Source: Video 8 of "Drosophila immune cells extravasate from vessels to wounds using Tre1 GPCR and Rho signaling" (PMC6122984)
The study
The authors laser-wound the wing epithelium of living Drosophila pupae beside a vein carrying hemocytes (fly immune cells), film the hemocytes, and test genes by knocking them down in these cells.

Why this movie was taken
It tests the integrin alpha-subunit gene inflated. Left panel: control. Right panel: hemocyte-specific inflated-RNAi (srp-Gal4 driver; which of the two RNAi lines used is not stated). Pupae are 75 h after puparium formation. Green is epithelium (ubiquitous GFP-Moesin); red is hemocytes (mCherry-Moesin). These are 3D surface renderings made in IMARIS from confocal stacks. 'Wound' is labelled in each panel; the vein is not. In this study wounds were about 40 µm wide and about 40 µm from vein L3. Each panel has its own clock, probably minutes after wounding: both read 14 min at the start, but at the end the left reads 32 min and the right 196 min, so do not assume the panels stay synchronised. Scale bar length not given.

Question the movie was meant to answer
How do hemocytes near a wound behave over time, and does this differ between control and inflated-RNAi?

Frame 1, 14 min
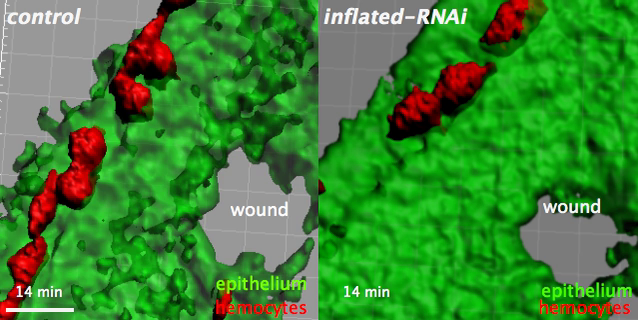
Hemocytes in both wings are still lined up along what must be the vein, with an open wound in the epithelium to one side. By this late pupal stage the wing is two thin epithelial sheets pressed together, and the veins are the channels left between them that carry hemolymph and hemocytes. To reach the damage, a hemocyte has to sense wound signals, grip the vein wall, squeeze out between epithelial cells and crawl through tissue, much as vertebrate leukocytes leave vessels. *inflated* encodes αPS2, which pairs with a β-integrin to link extracellular matrix to actin. Because the knockdown is confined to hemocytes, the movie asks whether these cells need their own αPS2 to leave the vein or travel; vertebrate leukocytes use integrins for adhesion and crossing vessel walls.

At 14 min the control cells form a file of rounded and elongated bodies, some touching. One more hemocyte lies near the wound's lower margin, its origin unknown. The knockdown cells are plump with short tapered ends, and none is at the wound. One has a faint, thin extension on its wound-facing side, possibly a probing protrusion beneath the epithelial surface. A single frame cannot show whether any cell is responding, so shape differences may just be cell-to-cell variation.

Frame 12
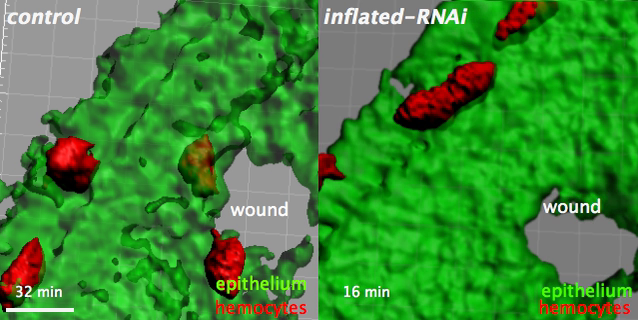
A control hemocyte leaves the vein and crawls to the wound. By 16 min it has pushed a thin process toward the damage, seen through the translucent epithelium and so beneath its surface. This process lengthens at 18 min, shortens at 20 min and is long and narrow by 22 min, while bulky hemocyte material remains at the vein. At 24 min the whole cell lies stretched beneath the epithelium, its rear just clear of the vein and its front at the wound margin; by 26 min a broad body sits at the wound edge, where it stays through 32 min. Several minutes of probing followed by passage of the body within about 2 min suggests that finding or opening a route out is the slow step, with actin protrusion leading and rear contraction probably pulling the body through. The lower hemocyte has also drawn up to the margin. Fewer cells remain in this vein stretch, but only one exit is visible; others may have moved along the vein.

The knockdown wing has advanced only to 16 min. Its adjacent pair now renders as one elongated body, probably pressed together, and the faint extension is no longer evident. Two minutes cannot reveal a defect.

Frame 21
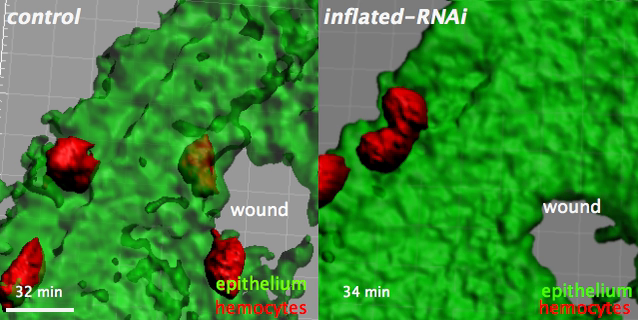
The *inflated*-knockdown hemocytes stay in the vein while remaining active. Their joined body resolves into two cells by 26 min, confirming that it was a pressed-together pair. By 30 min the vein cells have drawn out thin, pointed processes, mostly along the vein and toward one another rather than toward the wound. Within the next 4 min the upper cell of the pair shifts down the vein, and both round up in contact. A further cell leaves view along the vein early on.

Such quick extension and rounding suggests that actin protrusion and contraction still work without normal αPS2 levels, though hemolymph flow could help move the cells. The control panel is held at 32 min, but its hemocyte had reached the wound by 26 min; here none has left by 34 min, and the wound is still open. That fits a failure to grip or cross the vein wall, but weak wound sensing or simple delay remains possible, with so few cells.

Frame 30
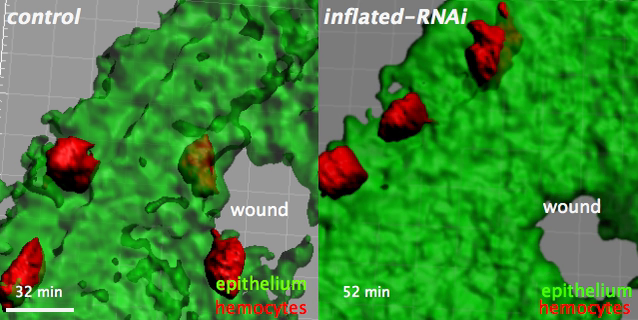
The *inflated*-knockdown hemocytes extend, withdraw and re-extend processes, yet none gets closer to the wound. By 38 min the upper cell of the pair separates and extends a thin process, roughly along the vein's length. Its tip, partly veiled by epithelium, stays near one spot at 40 to 42 min while the body slides back against its neighbour. At 44 min the cell is compact with only a short point, and by 46 min a process again reaches close to the same place. The tip may have been briefly anchored, perhaps through residual αPS2 or other adhesion molecules, but the withdrawal at 44 min argues against a lasting hold; reuse of the same narrow track beneath the epithelium could explain the repeated position.

By 48 min a body, probably this cell, lies beyond that spot, and by 50 min it is lobed and partly beneath the epithelium, no nearer the wound. Sliding along the vein or entering its wall could both look like this. Meanwhile, the next hemocyte keeps a short, wound-facing point from 46 to 52 min while its body stays put, so wound sensing may persist with exit stalled. The control panel remains held at 32 min.

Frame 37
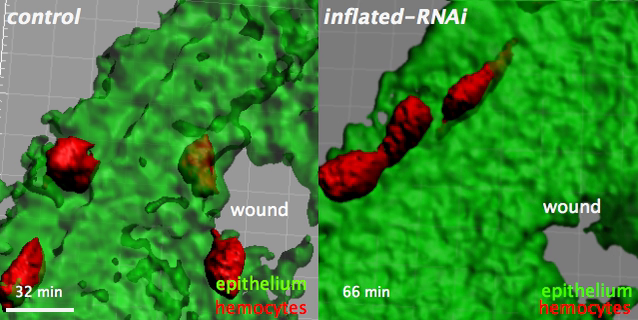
The *inflated*-knockdown hemocytes keep remodelling their shape, but more than an hour in, none has left the vein. The next hemocyte's wound-facing point is gone by 56 min without its body following, so that protrusion did not become an exit. The lowest cell likewise draws out a pointed process around 58 to 62 min, angled off the vein, and has largely withdrawn it by 64 min. Such short-lived protrusions fit an actin front that pushes out without enough grip to pull the body after it, though ordinary probing could look the same.

The upper cell condenses from its lobed form into a spindle, and by 66 min it is stretched along the vein with both tips veiled by epithelium. This favours movement along the vein over wall crossing, although a tip could be lodged in the wall. Between 64 and 66 min the other two lengthen into end-to-end contact, so shape change remains fast. The control panel is still held at 32 min.

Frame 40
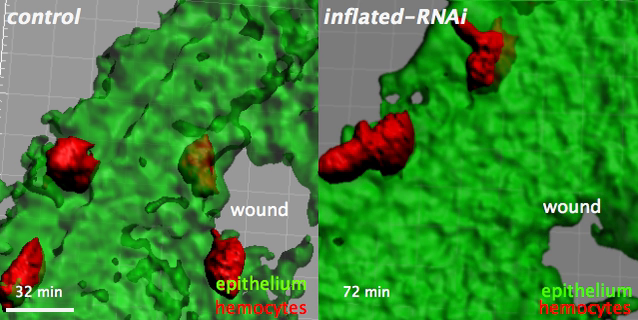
The *inflated*-knockdown hemocytes can still move along the vein, but none crosses toward the wound. Between 66 and 68 min the upper cell's body shifts about a cell length up the vein, ending close to where its veiled leading tip had been. It then changes shape with little net progress through 72 min, its wound-facing side still under epithelium. The body may have been pulled up to an attached tip, which would weaken the earlier idea of too little grip to move the body. Hemolymph flow could also have carried it. A stalk reaching beyond the view could be a new process or a second hemocyte in contact.

The two lower cells press into one continuous body by 68 to 70 min, and the upper of the pair broadens sideways by 72 min, still in the vein. Contraction and shape change therefore persist, making a specific block at the vein wall more plausible than general immobility, although weak wound sensing remains possible.

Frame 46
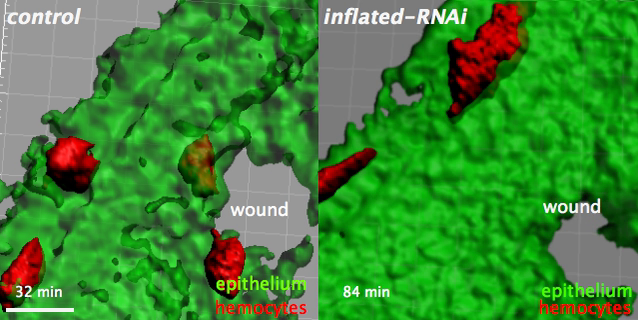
The *inflated*-knockdown hemocytes separate and regroup within the vein, but still none moves out toward the wound. The two lower cells first draw into one compact body by 76 min. At 78 min its upper end puts out a blunt, roughly wound-facing process that is gone by 80 min, another protrusion not followed by a body. A two-lobed shape at 80 min gives way by 82 min to two bodies, most simply the pair parting: one moves down the vein, the other up to touch the upper cell. By 84 min the upper cells render as one broad body whose exposed area is about a fifth larger than the two had separately, so part of a third hemocyte from up the vein may have joined. The lower cell is thin and mostly out of view.

Parting in opposite directions is hard to explain by steady one-way hemolymph flow, so active crawling or contraction probably contributes, although pulsatile flow could also do this. These cells evidently make and break contacts after αPS2 knockdown. The stalk on the upper cell disappears by 80 min, leaving its identity unresolved.

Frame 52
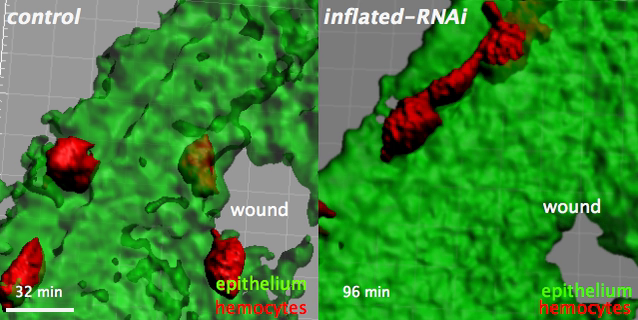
The *inflated*-knockdown hemocytes now travel down the vein and stretch out along it, still without crossing toward the wound. The lowest cell slips out of view by about 90 min, while the joined upper group follows the same way, its lower end advancing about a cell length by 92 min. The neighbouring vein edge barely shifts, so the cells are moving relative to the tissue. Shared direction makes hemolymph flow a stronger candidate than during the earlier parting, although crawling fits too.

At 92 to 94 min the group trails a thin, veiled process, possibly held by residual adhesion. Within the next 2 min it draws out into a chain of three linked bodies: a bulky lower one, a slender spindle and a bulky upper one. The group's exposed area is already that of nearly three cells, so the spindle is most simply a third hemocyte that had joined from up the vein, although a stretched part of a neighbour could look similar. A tip reappearing farther down the vein may belong to the departed cell. Mobility along the vein, with the wound still open, continues to favour a failure of exit over general paralysis.

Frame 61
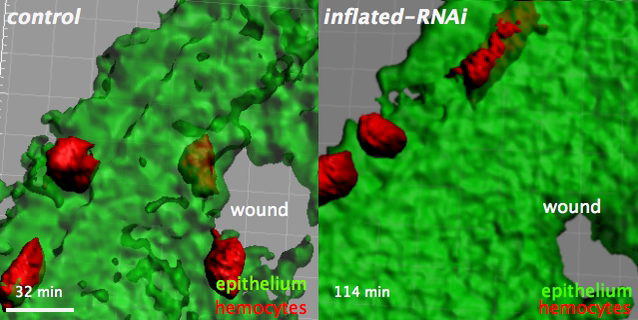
The *inflated*-knockdown hemocytes release one another and spread out along the vein, with none moving toward the open wound. The slender middle body of the chain thickens into a separate spindle-shaped cell by 98 to 102 min, and by 104 min all three are apart. By 106 min the lowest has moved down the vein and rounded up, while the upper one trails a process veiled by epithelium.

Between 108 and 110 min the upper cell draws back about half a cell length up the vein, toward that process, while the lowest stays put. Uniform flow cannot easily explain this; contraction toward an attached tip could. At 112 min hemocyte material here shows as two exposed patches joined beneath the epithelium, then as one elongated body with its wound-facing side covered at 114 min. It may be lodged partly in the vein wall, but it remains along the vein. The middle cell puts out short points at 110 min, then rounds up farther down by 114 min. Meanwhile the visible wound opening is about 30% smaller than at 14 min, so the epithelium is closing with no hemocyte seen at its edge. Contact release and motility therefore persist, so a block at exit remains likely, though poor wound sensing is not excluded.

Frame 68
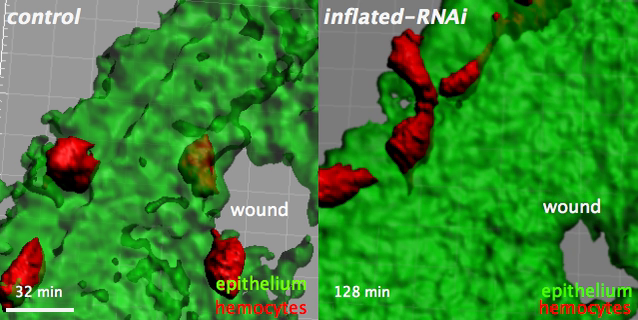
The *inflated*-knockdown hemocytes stay quiet for about 10 min, then extend and regroup within the vein; none reaches the wound. From 114 to 126 min the middle cell gradually shifts about half its width toward the wound-facing side of the vein, where epithelium begins to veil its edge. That could be weak wound attraction or just settling against the wall.

By 126 min the lowest cell has drawn out a pointed process. Within the next 2 min a long body appears, joined to the middle cell by a narrow neck and reaching up the vein. The added bulk suggests a fourth hemocyte, perhaps the one just coming into view from 118 min, although part of it could be a large extension of the middle cell. Such fast arrival would fit hemolymph flow or a quick release. The upper cell thins and trails a veiled process, while the middle cell sends a thin tip beneath the epithelium, angled off the vein. Its body has not followed, so whether this begins an exit remains open.

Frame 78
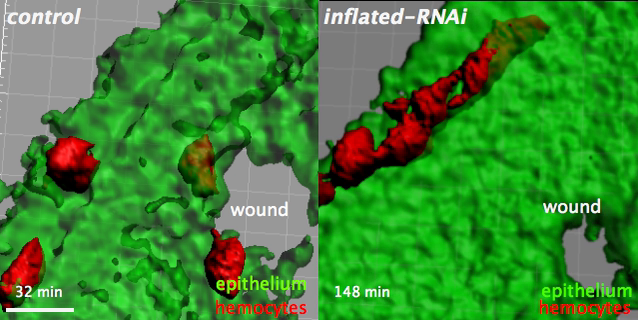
The *inflated*-knockdown hemocytes gather, split and re-form a chain along the vein, and still none crosses toward the wound. The thin tip beneath the epithelium at 128 min did not begin an exit: it is no longer evident by 130 min, and by 132 min its cell has joined a cluster. At 132 min the cluster pushes short processes beneath the epithelium on its wound-facing side, but these are gone by 134 min, another probe with no body following. The lowest cell has probably come up the vein into that cluster, since its place empties by 132 min as a bulky body appears at the cluster's lower end.

By 138 min the cluster parts into a lower pair and an elongated upper group, which shifts up the vein through 144 min while the pair mostly holds its place, then points down the vein. Such opposed behavior again suggests crawling or contraction rather than flow alone. The upper group also pushes a broad, veiled lobe farther up the vein, and by 148 min processes or bodies bridge the gap. The lobe may lie partly in the vein wall, but it runs along the vein, so it looks more like travel than exit. The visible wound opening is now about half its 14 min area.

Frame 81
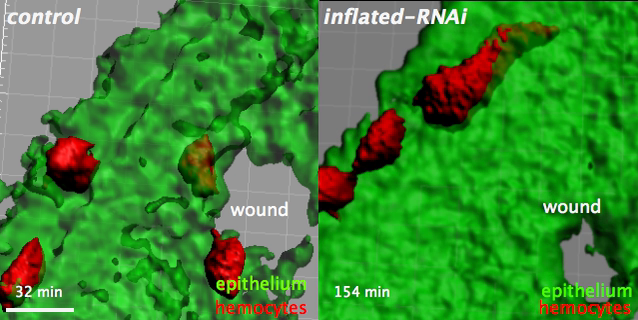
The *inflated*-knockdown hemocytes first pack into a tight line and then pull apart abruptly, all within the vein. At 150 min the loose chain becomes closely pressed bodies, and by 152 min most of it forms one continuous rod, its lower end meeting another hemocyte through a narrow neck. By 154 min the rod has split, leaving a gap of about half a cell length: one smaller cell stays near its earlier place, touching the lowest hemocyte, while the upper part shortens into a broad body, probably two or more cells.

The veiled lobe thins by 150 min, but its tip stays near the same spot and broadens again by 154 min. Contraction toward an attached tip could therefore explain the one-sided recoil, using residual αPS2 or other adhesion molecules, although hemolymph flow might also shift a loosened group. The process bends slightly off the vein's line without pointing clearly at the open wound, so exit still appears blocked while cell contacts and contractility persist.

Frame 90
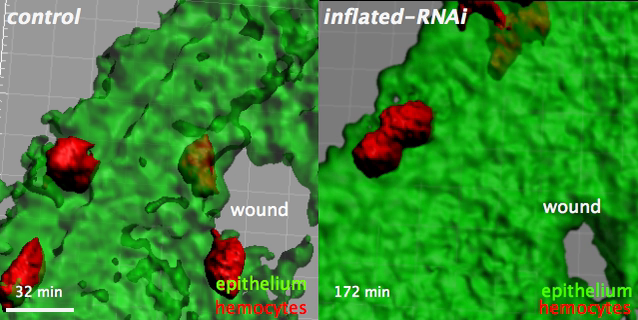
The *inflated*-knockdown hemocytes swap partners and drift up the vein, and no body reaches the wound. The middle cell lets go of the lowest by 158 min, moves up to touch the upper group at 160 min and merges with its outline by 162 min. By 166 min the upper group has pulled away, leaving the middle cell behind. The lowest cell, now pointed, then climbs to meet it as it eases back down, and by 172 min they are a rounded, pressed pair. Net movement up the vein could reflect hemolymph flow, but this convergence favours crawling or contraction.

The veiled material higher up stays near the vein's wound-facing side as the exposed body withdraws past it. It may therefore be a separate hemocyte lodged in or under the wall, rather than a process of the upper cell as I had assumed. By 172 min it extends a blunt process beneath the epithelium, mostly back down the vein. An early exit attempt is possible, but nothing yet shows a crossing.

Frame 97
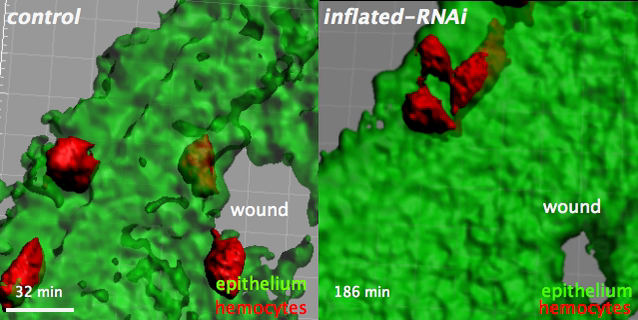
The *inflated*-knockdown hemocytes let go of one another and regroup higher up the vein, still without crossing toward the wound. From 174 to 178 min the middle cell stretches its contact with the lowest into a narrow neck, breaks it and moves up, while a thin process reaches down toward it from a cell above. At 174 to 176 min both the middle and lowest cells also push short processes beneath the epithelium on their wound-facing side. Neither body follows, and both processes are gone or nearly gone by 178 min, so probing of the covered side continues without exit. The lowest lags behind with a pointed rear until 184 min, then within 2 min advances about a cell length, so the three bodies meet at their tips. A drawn-out tail followed by a quick advance fits rear contraction after slow detachment, though a pulse of hemolymph could also sweep up a loosened cell.

At 174 min the veiled process higher up lengthens down the vein and its tip emerges uncovered, then is withdrawn by 176 min. That weakens my earlier suggestion of an exit attempt: it looks more like probing along the vein's covered edge. From 180 min the middle cell itself, followed from frame to frame, lies partly veiled on the wound-facing side, but its body stays along the vein.

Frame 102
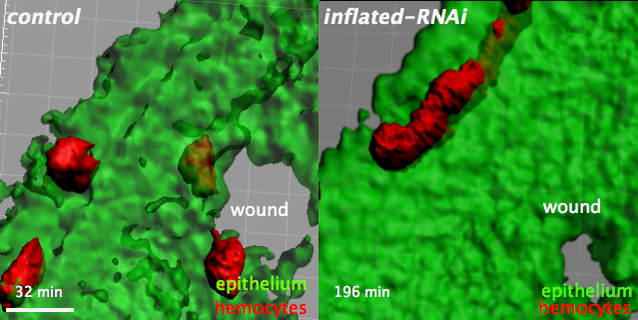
The *inflated*-knockdown hemocytes finish as they have behaved throughout, gathering and stretching along the vein without leaving it. The three bodies first join at their tips; the lowest rounds up by 188 min, and all three pack into one cluster by 192 min. By 194 min the cluster has swung into line with the vein, and by 196 min it is a long, narrower rod. Cell contacts plus confinement by the vein walls probably impose this shape. The veiled strand up the vein thins, then thickens again at 196 min, and could be another hemocyte or a process.

No visible hemocyte has reached the wound after more than three hours, whereas a control cell arrived by 26 min. The wound is still open but its visible area has fallen to about a third of that at 14 min, so the epithelium has been closing without visible hemocytes. Persistent motility makes general paralysis unlikely and supports a role for αPS2 in exit, probably gripping or crossing the vein wall. Impaired wound sensing remains possible. This is one wing each, the control ends at 32 min, and the more opaque epithelium here could hide a deep cell.

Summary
Hemocytes patrol the wing's veins, channels between two epithelial sheets. To reach damage they must sense it, cross the vein wall and crawl through tissue. In the control, one vein hemocyte extends a process toward the wound from 16 min, lies stretched beneath the epithelium with its rear clear of the vein at 24 min and has its body at the wound edge by 26 min. A second hemocyte, of unknown origin, draws up to the margin. Fewer cells remain in the vein by 32 min, when this panel stops.

The *inflated*-knockdown hemocytes stay along the vein until 196 min. They extend and withdraw processes (30 to 66 min), part in opposite directions (82 min), form a chain (96 min), split abruptly (154 min) and end as a packed rod. Short processes slip beneath the epithelium on the wound-facing side (128, 132, 174 to 176 min) but no body follows. Hemolymph flow may contribute, but the opposed movements suggest active crawling or contraction. Normal αPS2 levels, the integrin subunit encoded by *inflated*, therefore seem dispensable for shape change but probably help hemocytes grip or cross the vein wall. The visible wound opening meanwhile shrinks to about a third of its 14 min area.

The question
One control hemocyte leaves the vein and a second draws up to the wound within about half an hour, whereas *inflated*-knockdown hemocytes remain motile in the vein and none visibly arrives in three hours. The 14, 16 to 26 and 32 min control frames show the exit; the knockdown frames at 66, 96, 154 and 196 min show retention. Timing varies: in another wing of this study (Video 7, genotype not labelled) the first body leaves at about 44 to 52 min and hemocytes reach the margin near 100 min, so only the later part of the knockdown record clearly argues against simple delay.

The movie answers clearly that behavior differs in these two wings, but only partly why. It favors failed exit over paralysis without separating adhesion, wall crossing and wound sensing. Elsewhere in early pupae, hemocytes with impaired integrin adhesion still extend protrusions and orient toward wounds but migrate slowly [PMC3744071], which makes lost traction more plausible than lost sensing. There is one wing each, only one control exit was followed, the control ends early, and opaque epithelium could hide a deep cell.

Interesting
1. The knockdown wound narrows from 14 to 196 min as margins on opposite sides converge, with no hemocyte visible there. Closure can evidently proceed without visible arrival, but hemocytes may still speed it: in younger pupal wings, ablating them slows healing and epithelial migration [PMC11449448]. I am confident of the narrowing, but not of its independence from hemocytes, because part of the wound lies out of view and signals from vein hemocytes could act at a distance. Closure could be timed in control, knockdown and hemocyte-ablated wings at this stage.

2. Knockdown hemocytes repeatedly join and part. Embryonic hemocytes lacking the β-integrin have defective cell-cell repulsion [PMC4194352], so losing αPS2 might prolong contacts, or confinement alone might cluster the cells. Confidence is low, since control cells also touch at 14 min. Contact durations could be compared in unwounded veins of both genotypes, with membrane labels resolving individual cells.

3. Veiled processes or bodies recur on the wound-facing side of the vein (66, 112, 154, 180 to 196 min), and from 148 to 154 min a tip holds its place while bodies move. These could be stalled exits or anchors using residual αPS2 or other receptors. Confidence is low to moderate. Vein-wall and matrix markers in optical cross-section, plus *inflated* null hemocyte clones, would help distinguish these.

